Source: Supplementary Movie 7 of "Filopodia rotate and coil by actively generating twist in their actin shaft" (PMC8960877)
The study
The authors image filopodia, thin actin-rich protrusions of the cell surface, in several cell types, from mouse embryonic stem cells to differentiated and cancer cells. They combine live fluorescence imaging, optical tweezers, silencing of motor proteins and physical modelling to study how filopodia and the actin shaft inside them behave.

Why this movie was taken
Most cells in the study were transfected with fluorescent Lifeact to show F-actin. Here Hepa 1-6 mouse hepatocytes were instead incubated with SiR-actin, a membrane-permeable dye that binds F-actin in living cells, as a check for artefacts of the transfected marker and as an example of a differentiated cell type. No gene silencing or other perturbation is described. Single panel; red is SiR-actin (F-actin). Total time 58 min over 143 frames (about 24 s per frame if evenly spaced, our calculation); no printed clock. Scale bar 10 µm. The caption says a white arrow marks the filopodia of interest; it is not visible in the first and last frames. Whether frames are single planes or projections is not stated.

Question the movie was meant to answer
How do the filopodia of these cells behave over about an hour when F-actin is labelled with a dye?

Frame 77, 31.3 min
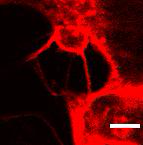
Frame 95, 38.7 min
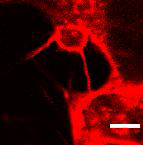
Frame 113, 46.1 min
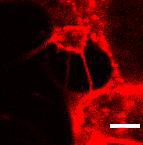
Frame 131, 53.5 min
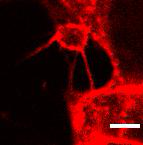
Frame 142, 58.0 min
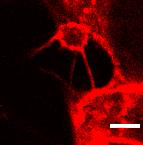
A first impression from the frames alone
The paired filopodia invert their fork, joined above and then joined below, as if wound round each other. Seen: at 42.8 min the two faint shafts meet in their upper part and part near the base. By 51.0-52.7 min they share a stem below and part above as a Y, the fork rises until they look single at about 54 min, and they part again by 55.9 min. Inference: two shafts swinging from one base need not reverse where they touch, but a crossing point that travels along a wound pair could give this sequence. If each shaft rotates about its base, neighbours could wrap and unwrap like two-strand rope, and fork height would count the wrapping. Plain membrane zipping, or overlap in projection of shafts that lost their identity between the two episodes, remains possible.

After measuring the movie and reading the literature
Swinging filopodium crosses, then zips along a neighbour
In one pair in one movie, a swinging finger-like cell projection first sweeps across a neighbouring thread and later bends to run along it, with a fork that climbs and falls as if the two zip and unzip; nothing shows that they wind round each other.

What cannot be tested comes first: there is no depth, no membrane label, and the shafts are not followed through frames 107-112. So contact, adhesion and identity are inferred. Everything below rests on one pair in one movie.

The reader saw two faint shafts joined above and parted below, then joined below and parted above, and suggested that they wind round each other. The shapes are real; the winding is not supported.

In the first pass (frames 98-106) a bright filopodium sweeps in from the left against a faint upright thread. At the base it starts on the left of the thread (64 against 72 px in frame 97) and some five frames later is on its right (72-73 against 66-68), with its upper part still on the left. The shafts cross high up and look joined above. By frame 106 they are parallel. One rod sweeping over another gives this; no rope is needed. The right shaft then fades, and a left arm can be followed only from about frame 113, so the reader's own refuter is partly met.

The second pass is different. From frame 117 the left arm meets the thread near the base; the fork climbs about 9 µm by frame 132 and falls again, the arm nearly free at 140-142. It enters and leaves on the left, so no crossing has to be undone. In 8 of 8 Y frames tested the arm bends at the fork to run along its neighbour; in 3 of 3 earlier frames it is straight. The neighbour is bowed toward the arm by 2.7±0.3 px (0.9 µm) in 136-139. This is outside a control range of -1.8 to +2.2 px, but the smaller bow of 125-128 is not, and blending of unresolved lines can add to it. A merged-line model wins in 136-139 and loses in 125-128; the stem is dimmer than both arms summed. I put side-by-side zippering at about 0.55, overlap in projection at 0.25, a sliding branch at 0.1 and winding at 0.07.

A joined pair with a shared tip segment also appears in Movie 1, in another cell type with another actin label; Movie 6 is ambiguous. None of three movies shows the inversion.

The source text cites Movies 6 and 7 only for rotation; Figs 1, 3 and 7 do not treat pairs. The nearest known result is axon zippering, with forks moving about 1 µm/min; filopodia twisted round each other are known from cryo-EM. What is left is one probable case of a sweeping filopodium that zips and unzips on its neighbour.

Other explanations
1) Overlap in projection only, in both passes: about 0.25. For: focal fading, three-pixel lines, 125-128 model test, bow partly within control and blending range. Against: the arm would have to bend exactly at the neighbour in 8 of 8 frames at differing fork heights.
2) The pair is wound and unwinds as rope: about 0.07. For: order does swap in pass 1; filopodia here are reported to rotate. Against: pass 2 opens and closes on the same side (0 of 1 swap); pass 1 is over in about 2 min and ends parallel, no crossing left; identity lost in 107-112; no depth.
3) A real actin branch or shared sleeve whose fork slides: about 0.1. For: bent Y, stem dimmer than the arms summed. Against: the arm runs nearly to the base at 117-121 and 140-142.
4) Compression, drift or bleaching: below 0.03. The bright bridge is nearly still while the thin shafts move; the fork is seen in consecutive frames.
Separate: different filaments in the two passes, about 0.4; this alone would break the 'inversion of a pair'.

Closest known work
Nearest: PMC5478281 (opened): axon shafts zipper and unzipper; Y vertex moves about 1 µm/min, set by tension against adhesion; simple zippers distinguished from crossings and entangled ones. Same: moving Y fork, bent shafts, similar speed, reversal. Differs: axons, no sweeping shaft. Left as new: one probable case in filopodia of a rotating kind.
PMC6341166 (opened): cryo-EM shows single filopodia twisted around other filopodia in CAD cells, nanotubes occasionally braided. Same: the wound state proposed by the reader. Differs: no wrap-unwrap cycle.
PMC3788765 (opened): dendritic filopodia touch each other transiently, cadherin/nectin/ZO-1 at contacts. Differs: no fork dynamics, mostly contacts of at least 1 h.
PMC13237313 (opened): review describing close-ended HeLa bridges made by twisting a double filopodial bridge, N-cadherin dependent. Differs: bridge between two cells; primary paper not found by search.
PMC8960877 (source, opened): rotation of single filopodia.
PMC10497540 (abstract only): protrusions coil round fibres.

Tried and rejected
Bow of the neighbour as proof of pulling: weakened by the no-contact control (-1.8 to +2.2 px) and by blending; before the fork climbs it even bows the other way, +0.8 to +1.1 (117-121), and during the merge it is uneven (-2.3, -0.5, -1.7, -0.2 in 129-132). Stem brightness as a count of shafts: inconclusive, 0.76 and 0.55 of the sum of arms. First line fit crashed on empty rows, redone. Straight-thread model split between the two Y phases. Movie 1 skeleton: fork stays within about 15 px while the joined tip segment shortens from about 100 to about 35 px; tip positions touch the crop edge, no rate claimed, so a climbing fork is not shown there. Handedness cannot be read here.

